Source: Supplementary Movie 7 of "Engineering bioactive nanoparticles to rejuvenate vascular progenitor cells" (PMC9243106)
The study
The authors work with human endothelial colony-forming cells (ECFCs), vascular progenitors isolated from umbilical cord blood of uncomplicated pregnancies or pregnancies with gestational diabetes mellitus (GDM). They attach lipid nanoparticles, about 150 nm wide, to the cell surface, loaded either with the TGF-β inhibitor SB-431542 or with vehicle only, and test what this does to cell behaviour.

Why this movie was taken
It is one of four films of a 2D tube formation assay on Matrigel, a standard test of vasculogenic behaviour. This one shows GDM-exposed ECFCs carrying vehicle-only nanoparticles, the control for the drug-loaded condition. Single panel: brightfield in grey with an orange-red overlay. The overlay is not explained for this movie; it is probably the DiI dye used to label the nanoparticles. The printed clock runs from 0:00 to 10:00, read as hours after plating; the frame interval is not stated. Scale bar 1000 µm.

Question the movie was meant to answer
How do the shape, position and arrangement of these cells change over time on Matrigel, and does any organisation that appears last?

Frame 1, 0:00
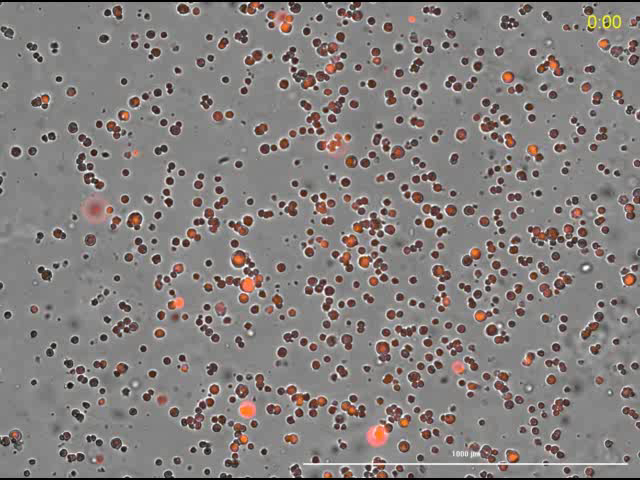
These endothelial progenitors have just been plated and have not yet begun to organise. Nearly every cell is still a sphere with a bright phase-like rim and no visible protrusions, as expected of cells whose cortical actomyosin keeps them round after detachment from culture. They lie scattered as singles, pairs and short clumps that probably reflect chance settling or incomplete dissociation rather than chosen partners.

Matrigel is a soft basement-membrane gel rich in laminin and collagen IV. In other studies, endothelial cells bind it through integrins, extend protrusions, pull on the matrix and follow the resulting tension and soluble cues toward neighbours. VE-cadherin junctions then join them into cords surrounding cell-free spaces. Such networks often later thin, break or collapse into clusters as contraction outweighs adhesion.

The overlay, probably DiI in the nanoparticles, is associated with most cells but very unevenly, suggesting variable particle loading. A few intense, blurred bodies probably sit above the focal plane, as unsettled cells or aggregates. Because these particles carry no SB-431542, TGF-β signalling should not be drug-inhibited, so the film tests what GDM-exposed cells do while merely carrying particles. The uneven starting density may matter, since sparse cells have farther to reach for partners.

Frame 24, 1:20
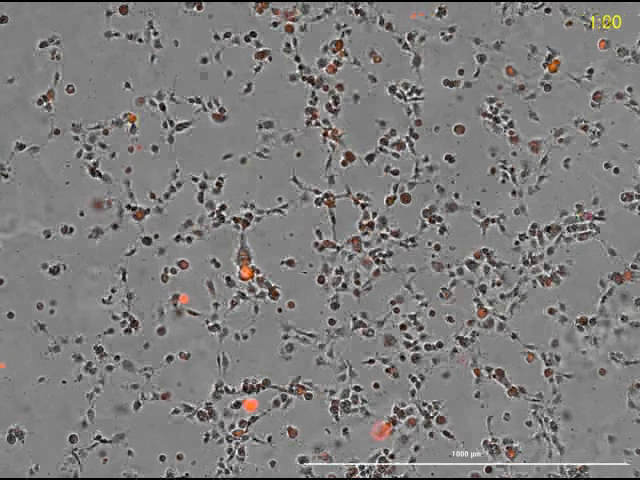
The progenitors have attached to the Matrigel and are switching from rounded to spread, connecting with neighbours as they do. The change starts slowly: most are still spheres at 0:20 and only a few have protrusions by 0:40, but by 1:00 many are angular or spindle-shaped, and by 1:20 short chains link clusters across small gaps. Integrin binding to laminin probably drives Rac-dependent actin protrusion, while actomyosin pulls on the gel and draws neighbours into line; neither force nor matrix strain is visible here. Chains form first where cells landed close together, such as the row near the lower edge, so chance spacing seeds the pattern. Sparse cells often remain round, so the response is asynchronous.

The overlay dims mostly before the cells change shape: the total signal falls by more than half between 0:00 and 0:20, while most cells are still spheres. Thinning by spreading therefore cannot be the main cause; particle loss, bleaching or a focus or display change could be. The most intense bodies stay almost in place, so they are probably lodged aggregates or dying cells rather than freely suspended, as I suggested earlier.

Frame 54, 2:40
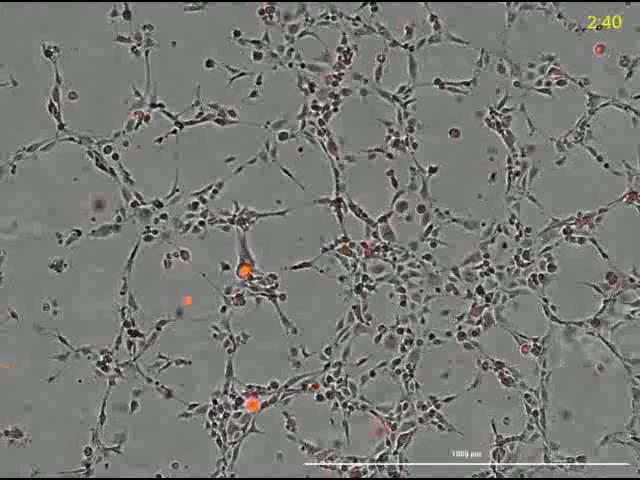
The progenitors have gone from short local chains to an open network of cords, mainly by rearranging existing cells; 80 minutes is too short for division to account for it. Around 1:40 to 2:00 most chains are still beaded and gapped. By 2:20 many have joined, and at 2:40 elongated cells lie end to end in long cords, clearest in the sparse left half, where they meet at multicellular nodes and border nearly cell-free spaces. Cells probably follow tension in the gel and contact cues, then stabilise contacts through VE-cadherin, though neither is visible.

Density shapes the result: the crowded centre-right has elongated cells but only small, poorly defined meshes, perhaps because neighbours on every side pull in competing directions. A few round singles and isolated clumps remain unincorporated.

The overlay now stays visible mainly in the brightest cells and bodies. Video compression removes weak signal at this stage, so further particle loss cannot be read from the fainter cells.

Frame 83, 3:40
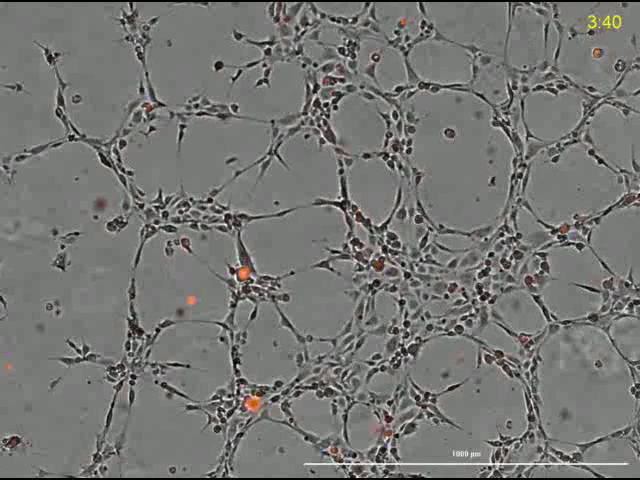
The endothelial network is closing: cords that ended in free tips now meet, and cell-free spaces become rounded meshes with continuous borders. Between the left-hand cluster and the central column, two facing sprouts joined at first by a barely visible thread become a continuous strand by 3:40, and cells on the right line up around a large oval space. First contacts do not always hold, since a fine thread hanging across the upper-left space is lost by 3:20 and leaves a short sprout. The smooth, arched mesh edges suggest that linked cells are pulling along their borders, probably through actomyosin coupled at junctions, although cells simply crawling out of the spaces would help produce the same shape.

The crowded centre is also sorting itself out: its edges sharpen into arcs, while its core remains a broad plexus of spread and round cells, too densely populated to reduce to single cords. Some star-shaped clumps keep unpaired protrusions, and isolated round cells stay excluded. Particle-labelled cells lie within cords and nodes, so carrying particles does not prevent incorporation; the overlay has levelled off, which weakens steady bleaching as an explanation for the early dimming.

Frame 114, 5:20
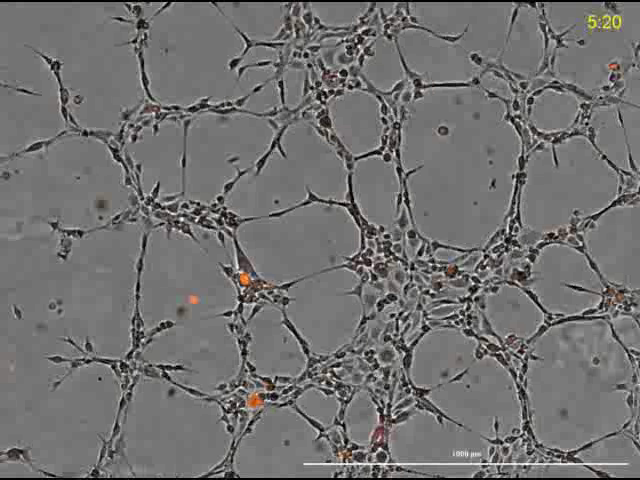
The endothelial network has passed from building to remodelling: most nodes and large meshes persist, while the cells pack into narrower, straighter cords. The loose multicellular band on the left compacts steadily, and the paired rows beside the large oval space draw together into one cord, as expected if junction-coupled actomyosin shortens and aligns cell chains, though crawling along neighbours could also contribute.

Remodelling works both ways. A hanging sprout in the upper left reaches the band below, splitting one mesh; by 4:40 a sprout from the brightly labelled left-hand node meets one from the plexus, dividing the large space between them; and a spindle cell below the plexus completes a crossing to the opposite cord by 5:20. A formerly detached left-hand clump also gains a chain to the network, so exclusion was not permanent for every cell. Meanwhile, a thin bridge across the lower-left space is lost, leaving a stub and merging two compartments; it probably detached or retracted under tension. A small upper-right mesh shrinks into a thick-walled ring.

The crowded centre narrows as adjoining spaces round up, yet remains a multicellular plexus. The network therefore holds together at this stage, with no general collapse.

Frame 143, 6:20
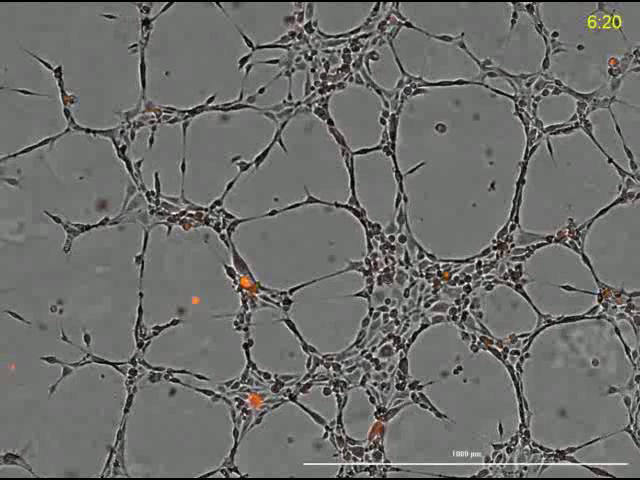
The endothelial network is still coarsening without losing its main framework: larger spaces round out while smaller compartments are squeezed shut. The opening of the thick-walled ring at upper right shrinks by roughly half, while the neighbouring large oval grows by about a sixth and its borders become smoother. Unequal tension in shared cords probably drives this, with junction-linked actomyosin pulling cells along the borders, although migration into nodes would have a similar effect.

New connections still form. A free sprout above the oval reaches the upper-right node and closes another compartment, and a rounded space opens within the crowded plexus at the top. In contrast, two thin strands that crossed the lower-right space from the plexus to opposite cords part by 6:00, leaving stubs. In one, the bridging spindle cell is replaced at 6:20 by two small rounded bodies lying side by side. The cell has probably divided, giving up its grip to round up, though breakage followed by local rounding is possible without a DNA marker.

The left band compacts further. The central plexus remains broad but contains more compact, rounded cells, probably because contraction is beginning to outweigh spreading; rounding alone does not show that they are dying.

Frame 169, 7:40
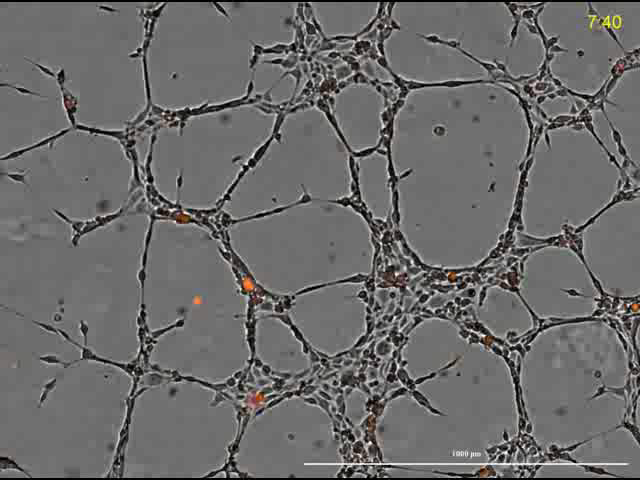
The endothelial network keeps its main nodes and large meshes, but its weaker links are now failing about as often as new ones form. The bridge that split the upper-left mesh holds until about 7:20, then is gone at 7:40, leaving a stub. The cord above the large oval comes away from its left-hand node, partly undoing the compartment closure I described at 6:20, and the long strand across the centre-left mesh thins to a thread beside the central column. Few-celled links probably give way because few junctions and adhesions bear the load, whereas multicellular cords share it.

Cells still rejoin: two opposing sprouts in the left band meet to form a second strand, and below the plexus neighbouring cords draw together and squeeze a gap. In the lower-right space, the two small bodies have elongated by 6:40 and join a regrowing branch from the plexus by about 7:00 to 7:20. This re-spreading supports division as their origin, and it shows that retraction there was reversible. The plexus narrows at its upper neck, but its core remains an unresolved mesh of stretched cells.

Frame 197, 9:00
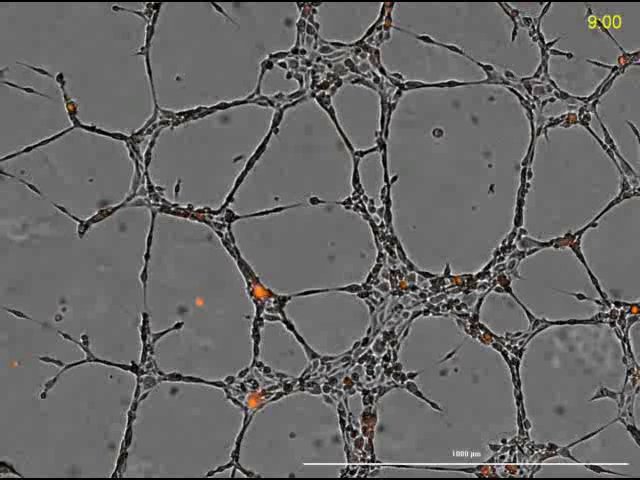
The endothelial network holds its main framework while the weakest strands keep turning over, and some of its sparse outer cells appear to divide. At far left, two spindle-shaped cells round up completely at 8:00, each is a pair of small bodies at 8:20, and both pairs have spread again by 8:40; a third cell on the same branch probably follows the same course. Division thus adds cells at the sparse margin, though too few were seen to explain the network.

The strand across the centre-left mesh stays continuous until about 8:40, then parts by 9:00, leaving a tapered stub. Its branch-point cell has drawn into a compact body, still joined by a fine thread to the opposite node. Tension may have broken the link, or this cell may be rounding to divide. At the sprouts below the plexus, a spindle cell separates early and stays in place, apparently held by a fine process toward the opposite cord.

Reconnection continues: the cord above the large oval regains its left-hand attachment, so the loss I noted at 7:40 was temporary. At far left, spindle cells line up toward the incorporated clump, and a previously separate cell joins the lower branch. The plexus slims above and below, with more compact cells in its lower core, consistent with continuing contraction, although migration into cords could contribute.

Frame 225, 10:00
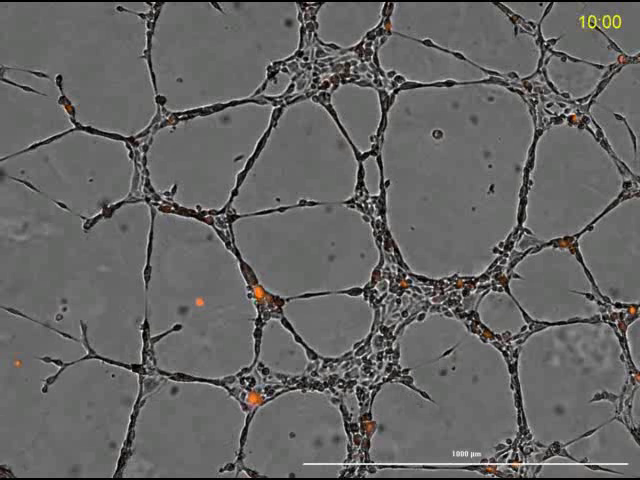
The endothelial network reaches the end of the film intact, with reconnection outpacing loss in this last hour. The break across the centre-left mesh proves temporary: the compact cell becomes a sphere about 30 µm wide with no visible links at 9:20, is replaced by two small bodies lying in line with the strand at 9:40, and these elongate by 10:00 as the bridge is restored through them. The cell has most likely divided, and its daughters rejoin the neighbours it had let go. This favours mitotic rounding over tension failure for the break at 9:00, although no DNA marker confirms it. In HeLa cells, mitosis is known to weaken adhesion to matrix proteins (PMC10104879), which would make a one-cell link vulnerable.

The stranded spindle cell below the plexus regains a thin link, far-left spindle cells extend into a chain toward their clump, and opposing sprouts at upper right meet. Meanwhile, the paired cords left of the large oval draw together, shortening the rung between them, and the plexus's lower band packs more tightly, consistent with junction-coupled contraction.

Organisation therefore lasts to ten hours as a stable multicellular framework with changeable thin links. Brightfield cannot show whether these cords contain lumens.

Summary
GDM-exposed endothelial progenitors built a persistent network on Matrigel. They started as scattered spheres at 0:00, spread unevenly from about 0:40 and formed short chains by 1:20. By 2:40, elongated cells lay end to end in cords meeting at multicellular nodes, too soon for division to account for the pattern. Many meshes had closed by 3:40. From about 5:20, remodelling dominated: cords narrowed and straightened, large spaces rounded, some small compartments shrank, and the crowded central plexus slimmed. The area covered by cells fell by about a quarter between 2:40 and 10:00, while the large oval roughly doubled after 3:40. Thin links broke and re-formed from 3:20 onward, while the main framework held. A few cells appeared to divide after 6:00.

As known from other endothelial work, integrins probably anchored the cells to the matrix, actomyosin supplied tension and VE-cadherin junctions shared it along cords; none of these is labelled here. Starting density seemed to guide the pattern: sparse regions made slender cords, while the crowded centre remained a plexus. Cells with overlay signal, probably DiI-labelled particles, joined both.

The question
Cells change from round to spindle-shaped or stretched, gather from scattered positions into cords and nodes, and enclose nearly cell-free meshes. Comparing 0:00 with 2:40 shows the conversion; 5:20, 7:40 and 10:00 show that most principal nodes and large meshes last to the end of the film, although the cords shift and narrow. The lasting organisation is the multicellular framework; few-celled links are changeable. The movie answers the question clearly for this field over ten hours. Networks also last to ten hours in the companion films of vehicle-carrying ECFCs from the non-GDM group and of GDM-exposed cells with SB-431542, so persistence alone does not separate these conditions. Later stability, lumens, and any effect of GDM, particles or TGF-β inhibition cannot be judged from single fields.

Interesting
First, unincorporated objects creep inward from several sides. Between 2:40 and 10:00, the round cell in the large oval shifts leftward by about 50 µm, debris there moves down by about 35 µm, and isolated labelled bodies on the left move rightward by about 40 µm, while specks at lower right move left and up. These opposing directions exclude simple stage drift. Cells may be pulling the gel inward, as co-movement of cells and matrix has been tracked on Matrigel (PMC6834294). Confidence is moderate, since some objects could crawl; track embedded beads with and without blebbistatin.

Second, a thin link can open while one of its cells apparently divides, then close through the daughters: lower right at 6:00–7:20 and centre-left at 9:00–10:00. Other losses, such as the upper-left bridge at 7:40, show no rounding and may be tension failures. Confidence is high for the sequence and moderate for division; image labelled histones and actin.

Third, the overlay loses over half its signal by 0:20, before most cells spread, yet bright spots persist in cords and nodes to 10:00. Particles may detach early, or be internalised and concentrated. Confidence is low, because bleaching, focus, display scaling and video compression could contribute; measure calibrated fluorescence with surface quenching and lysosome markers.

